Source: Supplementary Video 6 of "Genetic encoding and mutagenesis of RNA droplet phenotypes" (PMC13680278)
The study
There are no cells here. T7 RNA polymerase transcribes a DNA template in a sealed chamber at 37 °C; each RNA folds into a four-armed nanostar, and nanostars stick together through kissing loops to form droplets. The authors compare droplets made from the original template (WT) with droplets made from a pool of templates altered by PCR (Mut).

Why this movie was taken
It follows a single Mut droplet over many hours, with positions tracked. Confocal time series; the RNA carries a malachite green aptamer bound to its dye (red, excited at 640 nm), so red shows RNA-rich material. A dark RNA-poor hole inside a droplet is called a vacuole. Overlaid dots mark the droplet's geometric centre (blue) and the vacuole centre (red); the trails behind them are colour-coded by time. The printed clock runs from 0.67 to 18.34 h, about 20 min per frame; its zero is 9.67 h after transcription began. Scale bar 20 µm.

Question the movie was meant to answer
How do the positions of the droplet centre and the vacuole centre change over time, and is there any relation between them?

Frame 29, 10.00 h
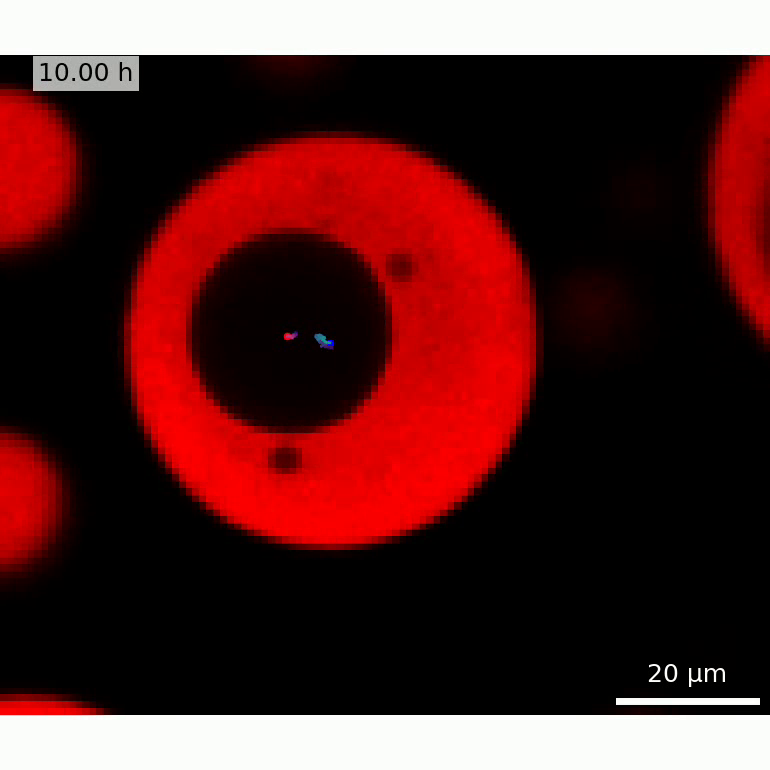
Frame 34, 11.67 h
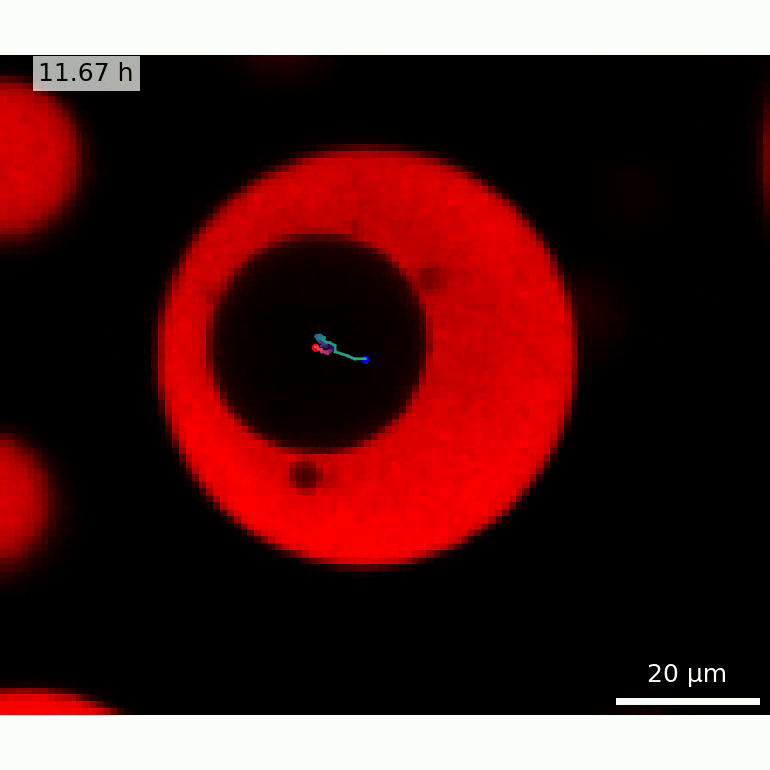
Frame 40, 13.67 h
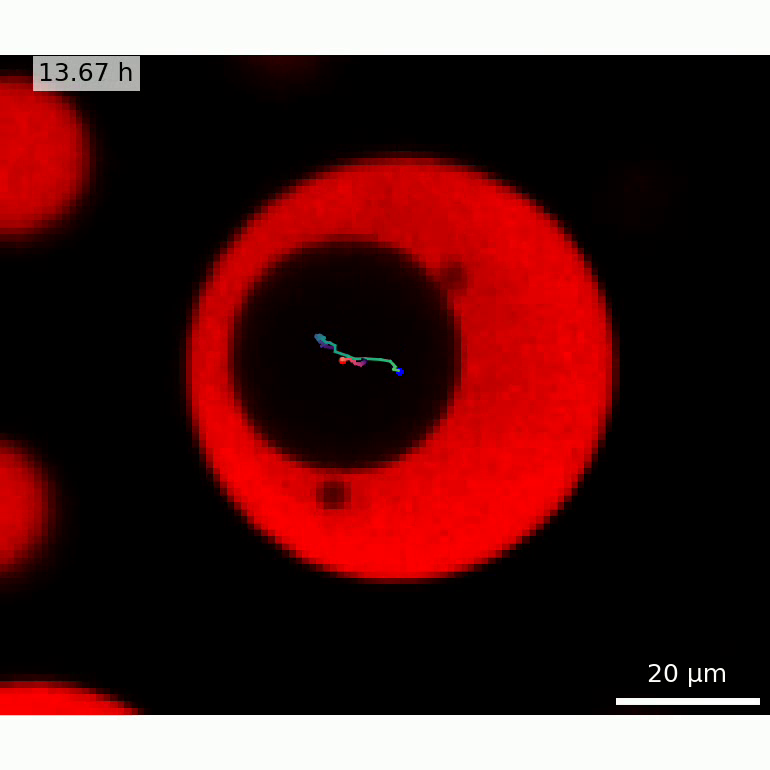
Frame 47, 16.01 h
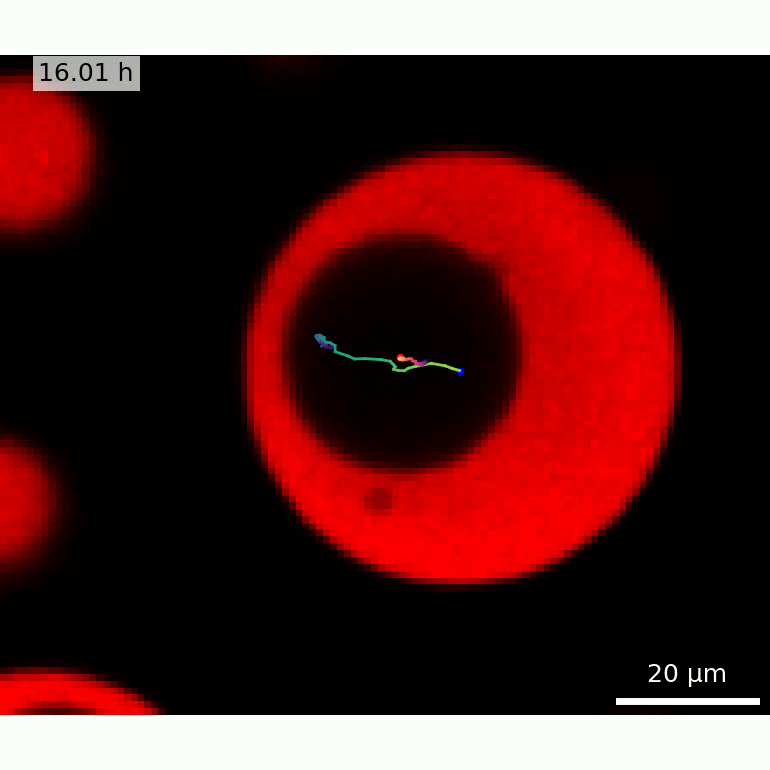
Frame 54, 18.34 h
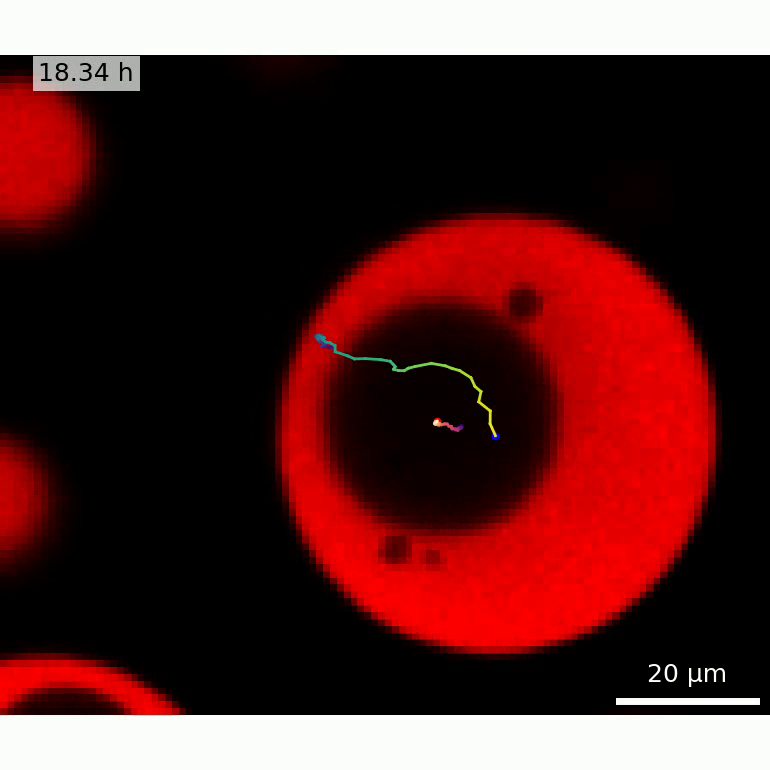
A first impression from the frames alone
When the droplet turns, the backward slip of its small vacuoles turns too, but the large vacuole hardly slips. Seen: during the earlier, roughly straight travel, both small vacuoles fall behind along that path; one loses about 5 µm on the droplet centre between 11.67 and 18.34 h. After the turn at about 16 h, both also shift about 2-5 µm opposite to the new heading. The large vacuole keeps nearly the same offset (about 8.5 µm). Vacuole growth cannot explain this, because radial pushing would not follow the heading. Inference: the droplet rolls or shears internally as it advances. In a forward-rolling sphere, material below the centre moves backward and material at centre height moves up or down. The small vacuoles may therefore lie below the large vacuole's centre. Rolling without slip over 27 µm on a radius of about 30 µm would be about 50° of rotation, enough to carry the large vacuole out of the section while vacuoles near the rotation axis stay visible. That agrees with its edge softening while the small ones sharpen.

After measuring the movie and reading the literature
A moving RNA droplet may roll, not slide
As one hole-containing RNA droplet creeps across its chamber, its two best-followed small holes fall behind by about a third of the distance travelled, turning with its heading, and their changes of focus suggest, without proving it, that the droplet's interior turns over as it moves.

Droplets of RNA with light, RNA-poor holes creep across their chamber over hours. The authors attribute this to hole growth displacing RNA. The first reader noticed that small holes lag behind one droplet, and that the lag turns when the droplet turns.

The decisive test, depth by z-stack, cannot be run on this movie, and a population test in Video 2 gave no common backward slip (11 of 19 moving droplets, p=0.26). The claim below is therefore about one droplet, with one supporting case.

The observation holds. While the droplet sat still and its large hole grew fast, the small holes moved outwards, as pushing by growth predicts. Once it travelled, 2 of 2 well-tracked small holes fell behind by about 0.3 µm per µm, with almost the same coefficient after the turn (-0.35) as before (-0.29) and little sideways slip. The large hole's section had stopped growing by the turn. The large hole lagged 2.7 µm in the first leg and about nothing afterwards.

The reader inferred rolling. In a rolling ball, material behind the centre rises and material ahead sinks. From measured paths alone, the lower-left hole should reach its extreme depth at frame 47; its contrast is lowest there and then recovers. The upper-right hole should do so at frame 46; it is faint over frames 35-47 and then sharpens, but its minimum is at frame 35. So the timing is exact for one of two, and I had seen the contrast values beforehand. A slow focus change cannot be ruled out, since one neighbour's edge softens over the movie, though the droplet's own edge does not.

In bright-field Video 3, one droplet moved 17.7 µm; 3 of 4 inclusions fell back 14-16 µm and one gained 2.5 µm on the centre. Opposite slip in one body suggests turning over. But this droplet had just fused with a neighbour, and its inclusions had also shifted earlier, when it barely travelled.

How far the droplet turns is unknown: angle and depth trade off completely in a 3D fit. The reader's 50 degrees is a guess, and rigid rolling cannot be told from shear. Internal circulation remains a live rival. What drives the motion is untested.

The source paper shows this droplet but plots the large hole relative to the droplet centre; I found no mention of rolling. In the laboratory frame the hole travels with the droplet. Rolling would also give an anti-parallel relative displacement, so that measure alone does not show that hole growth drives motion. Rolling drops are well known; the nearest opened condensate paper (PMC10275875) reports jetting from popping holes instead.

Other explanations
1. Growth of the large vacuole pushing the small ones (about 4%): seen in frames 1-28, but radial; the large section stops growing at frame 44 while slip continues. Growth outside the plane is not visible.
2. Internal circulation, forward in the core and backward at the edge (about 18%): fits backward slip of peripheral vacuoles and the small slip of the large one, and could fit Video 3 only if the forward inclusion lay in a forward stream. It does not by itself predict focus loss and recovery around the turn, and sits poorly with the authors' viscosity estimate of about 1 Pa s and no FRAP recovery in 10 min. Not excluded.
3. Spin about the vertical axis (<2%): would move opposite vacuoles in opposite directions; both go the same way.
4. Drift, focus change or centroid error (about 6%): slip is measured within the droplet and is several µm against a fit residual of about 0.4 µm. But the neighbour check is crude: the top-left neighbour's edge jitters by about 1.7 µm in frames 43-46 and its edge width rises from 3.2 to about 5 µm over the movie, so a slow focus change may contribute to the contrast changes, though not to the lateral slip.
5. Lower material held by the glass while the upper part advances (shear): counted within the best explanation; cannot be told from rolling here.

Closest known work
Nearest opened, besides the source: PMC10275875 (passages read; DNA nanostar droplets): popping vacuoles jet and move the droplet; vacuoles are lighter and rise. Same class of material and same buoyancy; differs because here vacuoles persist without popping. My keyword search there showed no rolling.
PMC13680278 (source, opened): same droplet; the large vacuole's lag is shown and explained by mass redistribution.
PMC12407311 (abstract only): magnetic emulsions rolling on a surface, externally driven. PMC8302624 (abstract only): water droplets rolling and slipping on hydrophobic plates.
Left as new: heading-following slip of small vacuoles, with focus changes consistent with turning over, in a vacuolated RNA droplet. Six title/abstract searches of open papers found no such report.

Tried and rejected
3D rolling fit for the angle: depth and angle are degenerate.
Video 2: 48 windows, 19 droplets moving over 5 µm; 11 of 19 negative, p=0.26; section-size trend not as expected if larger droplets were cut further below centre (26-32 µm -0.14; 32-40 -0.02; 40-60 +0.05). Along-heading scatter exceeds sideways (0.23 vs 0.14, p=0.013 at 5 µm) but not significantly at 8 µm (p=0.19, 12 droplets), and centroid noise also adds along-heading scatter. Of 3 windows with several vacuoles, 2 show slips of opposite sign in one droplet. Small vacuoles: at the 5 µm cut the per-droplet medians are mostly negative, in 8 droplets, too few to test.
Upper-left and top vacuoles: too faint in later frames to rely on. The main droplet was not located in Video 2. One neighbour circle fit failed; a cruder edge measure was used, parts of which mix in other objects.

